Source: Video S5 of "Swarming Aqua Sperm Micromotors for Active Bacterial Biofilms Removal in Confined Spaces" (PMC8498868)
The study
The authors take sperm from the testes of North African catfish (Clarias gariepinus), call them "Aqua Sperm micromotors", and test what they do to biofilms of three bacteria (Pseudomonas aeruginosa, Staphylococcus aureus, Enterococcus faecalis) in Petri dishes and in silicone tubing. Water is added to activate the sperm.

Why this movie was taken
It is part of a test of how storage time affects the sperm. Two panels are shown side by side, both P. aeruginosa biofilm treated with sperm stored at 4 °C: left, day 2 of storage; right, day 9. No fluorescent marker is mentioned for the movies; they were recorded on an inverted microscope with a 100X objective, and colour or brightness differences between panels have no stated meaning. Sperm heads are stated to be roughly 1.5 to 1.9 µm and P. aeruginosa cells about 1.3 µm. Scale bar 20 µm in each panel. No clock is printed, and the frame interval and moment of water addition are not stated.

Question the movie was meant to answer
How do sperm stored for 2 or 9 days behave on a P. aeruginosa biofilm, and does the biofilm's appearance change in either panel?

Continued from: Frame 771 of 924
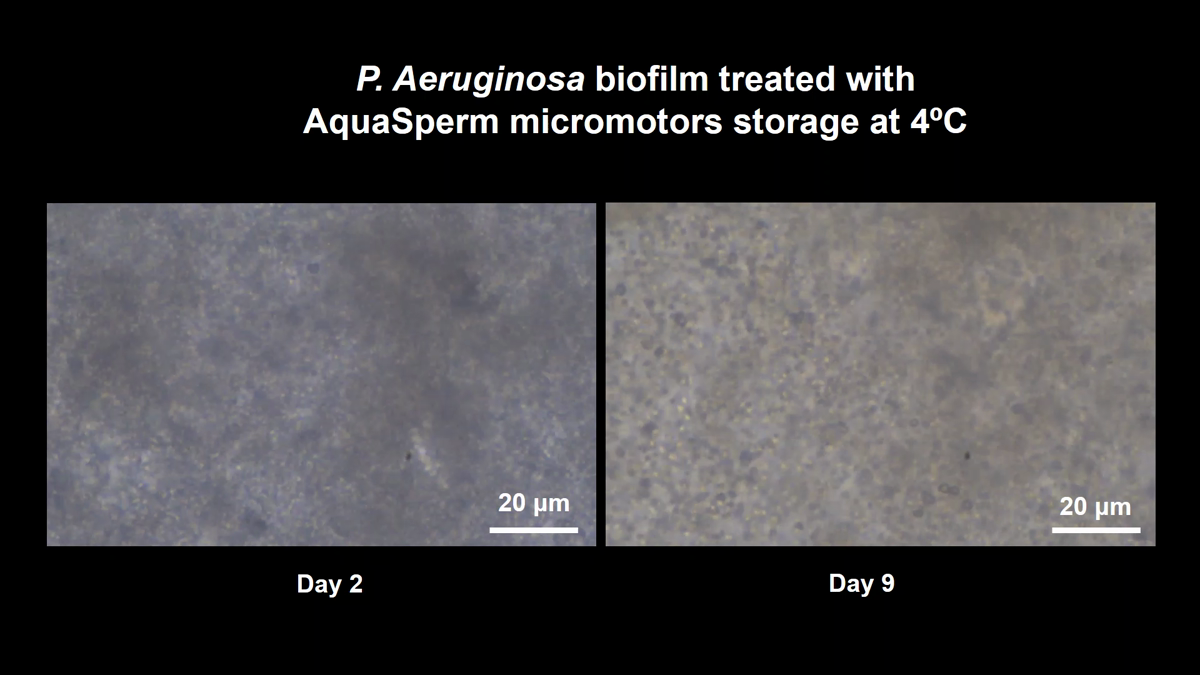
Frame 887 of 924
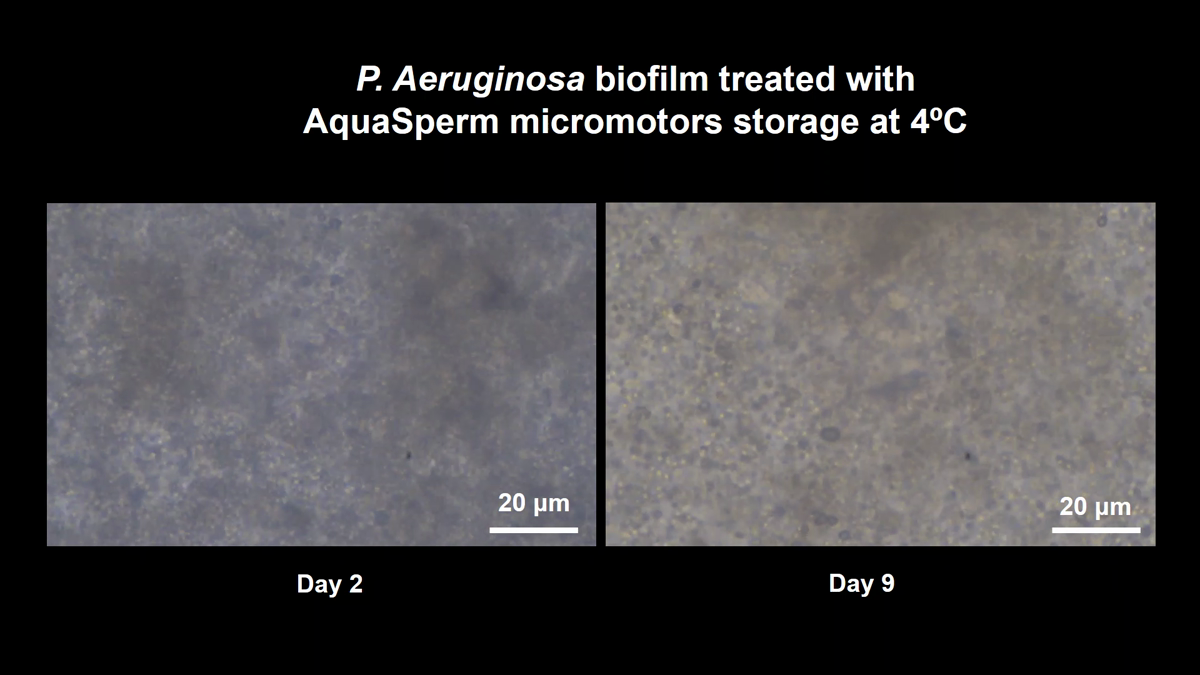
In the day 9 panel, the small cells have slowed enough that about half of the fine pattern survives from one view to another two frames later, and the bodies mostly drift together, by about 20 µm over the interval. This common drift nearly equals that of the overlying shade, about 22 µm, so slow flow or stage drift carries both. The clump, still about 13 µm long, drifts only roughly 13 µm and slowly reverses its tilt. A rounded body about 4 µm wide, distinct late on, outpaces the clump before slowing. A stage shift alone would move everything equally, so some of this is separate movement, perhaps at different depths. That body is too wide for a single sperm head and could be a small clump or another testicular cell. Sperm-sized bodies persist where the shade is thin, without lasting cleared patches.

In the day 2 panel, the dark body and surrounding shade drift slowly together by about 7 to 9 µm. The grain is slowing too and is easier to follow than at any time since the early jolts. The pale slit fades early without widening, so the gap I suggested was at most transient. The layer stays continuous, and directed swimming by single sperm remains unresolved at both ages.

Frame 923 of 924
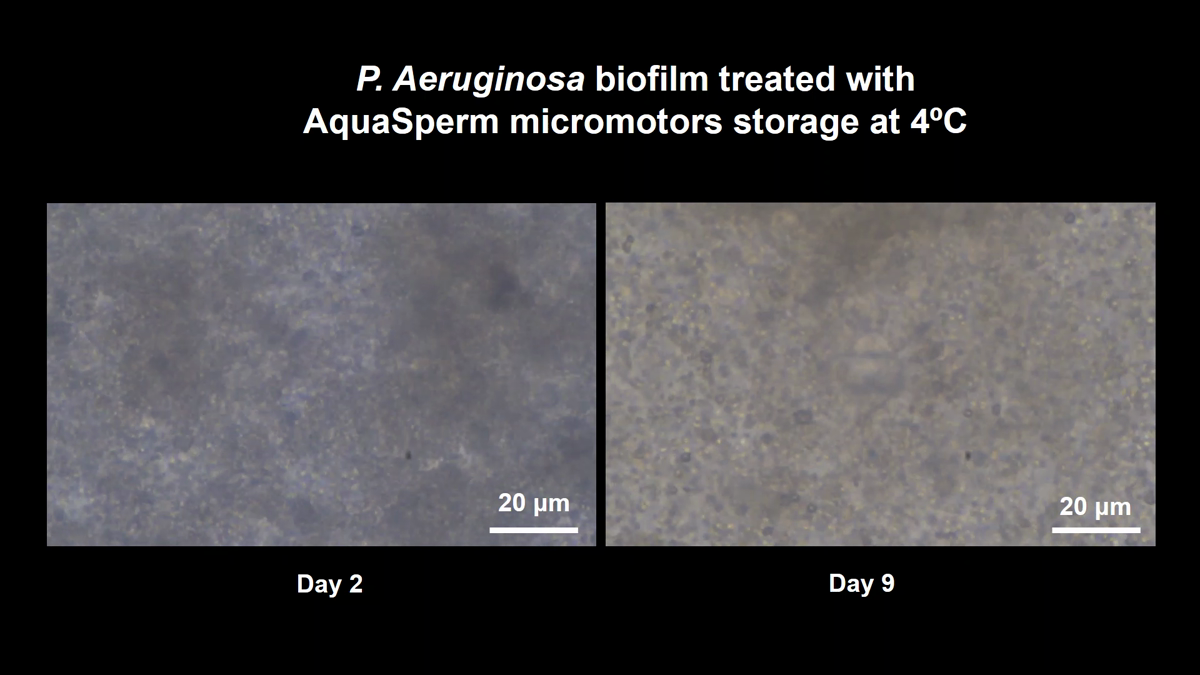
The day 9 suspension ends loose but much quieter, with no visible biofilm clearing. Many sperm-sized bodies can now be followed from frame to frame, and most drift the same way by about 6 µm. The shade and the 4 µm rounded body move similarly, about 7 µm, and the clump about 5 µm, so slow flow or stage drift now carries the field, with only small independent shifts left. The clump shortens into paired bars with a paler centre, probably by rotation or focus.

In the day 2 panel, the dark body moves only about 1 µm and softens, while the layer stays gap-free. Its fine grain still changes, but more slowly than before.

At both ages, then, small cells that earlier could not be matched between frames have slowed. Sperm running down after activation would do this, and the study's movie of sperm in water shows the same slowing. Bacteria losing motility could contribute, and no tail or directed path is resolved. The movie therefore favours some motility at both storage ages, but it does not settle whether storage weakened it or whether any biofilm was removed.

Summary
*P. aeruginosa* biofilm cells are held in a self-made matrix. Freshwater fish sperm start beating when water lowers osmolality and usually stop within about a minute (PMC13565002), so storage could weaken any mechanical attack on the matrix. Up to about frame 65, most changes are focus and stage adjustments: both layers blur and regain their texture, day 2 bodies shuttle back and forth with focus (frames 17–21), and the day 9 view probably moves to another area around frames 51–61.

From frame 65 to about 125, the day 2 grain jostles slowly and can be followed. After a series of jolts from frame 135, it is replaced within two frames. By frame 191 the day 9 layer resolves into rounded bodies about 2 µm across, probably sperm heads, and they too cannot be matched two frames apart, while loose clumps can. This unordered motion is fastest around frames 307–539 at day 9, then fades; slow, mostly one-way carriage dominates by frame 923. Day 2 also slows gradually after frame 191. The pale slit near frame 771 does not persist. No clock is shown, so rates are known only per frame.

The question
The movie answers this only partly. At both ages, many small cells move fast and without shared direction, then slow (day 9, frames 191–923; day 2, from about frame 137). The study's movie of sperm in water shows the same bodies and the same slowing, so active sperm are the likeliest source, clearest at day 9. At day 2, sperm cannot be told from bacteria by eye. No tail or directed path is resolved, and differing focus prevents a fair comparison, so an effect of storage on motility is not shown.

Appearance changes in both panels, but through focus, view changes, moving cells and drifting material. Neither shows lasting clearing or visible detachment (frames 423, 923). Without an untreated control or a matched before-and-after field, biofilm removal cannot be judged.

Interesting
1. The small cells slow at both ages. Correlation between views two frames apart rises from about 0.2 (day 9, frames 307–539) to 0.5, and from about 0.3 (day 2, frames 191–307) to 0.6. Sperm running out of ATP would do this; oxygen-starved bacteria could too. Confidence is high in the slowing, moderate in its source. Repeat with a marked moment of water addition, labelled sperm, immobilised sperm and bacteria alone, and measure ATP at each storage day.

2. The day 9 clump reverses its tilt repeatedly with little travel (frames 423–655), while small cells around it are still moving fast. Uneven pushes from them could cause this; eddies remain possible. Confidence is low to moderate. Compare tracer-bead rotation with live and immobilised sperm in a sealed chamber.

3. Day 9 cells occur in clumps, and two clumps come closer together, from about 23 to 15 µm (frames 127–191). Stored sperm may stick to each other, to bacteria or to freed matrix. I am fairly sure the clumps are loose, but unsure of their composition. Label sperm DNA, bacteria and matrix separately, and add DNase to test whether extracellular DNA binds them.

4. A rounded body about 4 µm wide travels among smaller day 9 cells (frames 851–923). It could be a testicular cell, a small clump or a sperm swollen in water after storage damaged its membrane. Confidence in its identity is low. Use viability and membrane dyes across storage days.

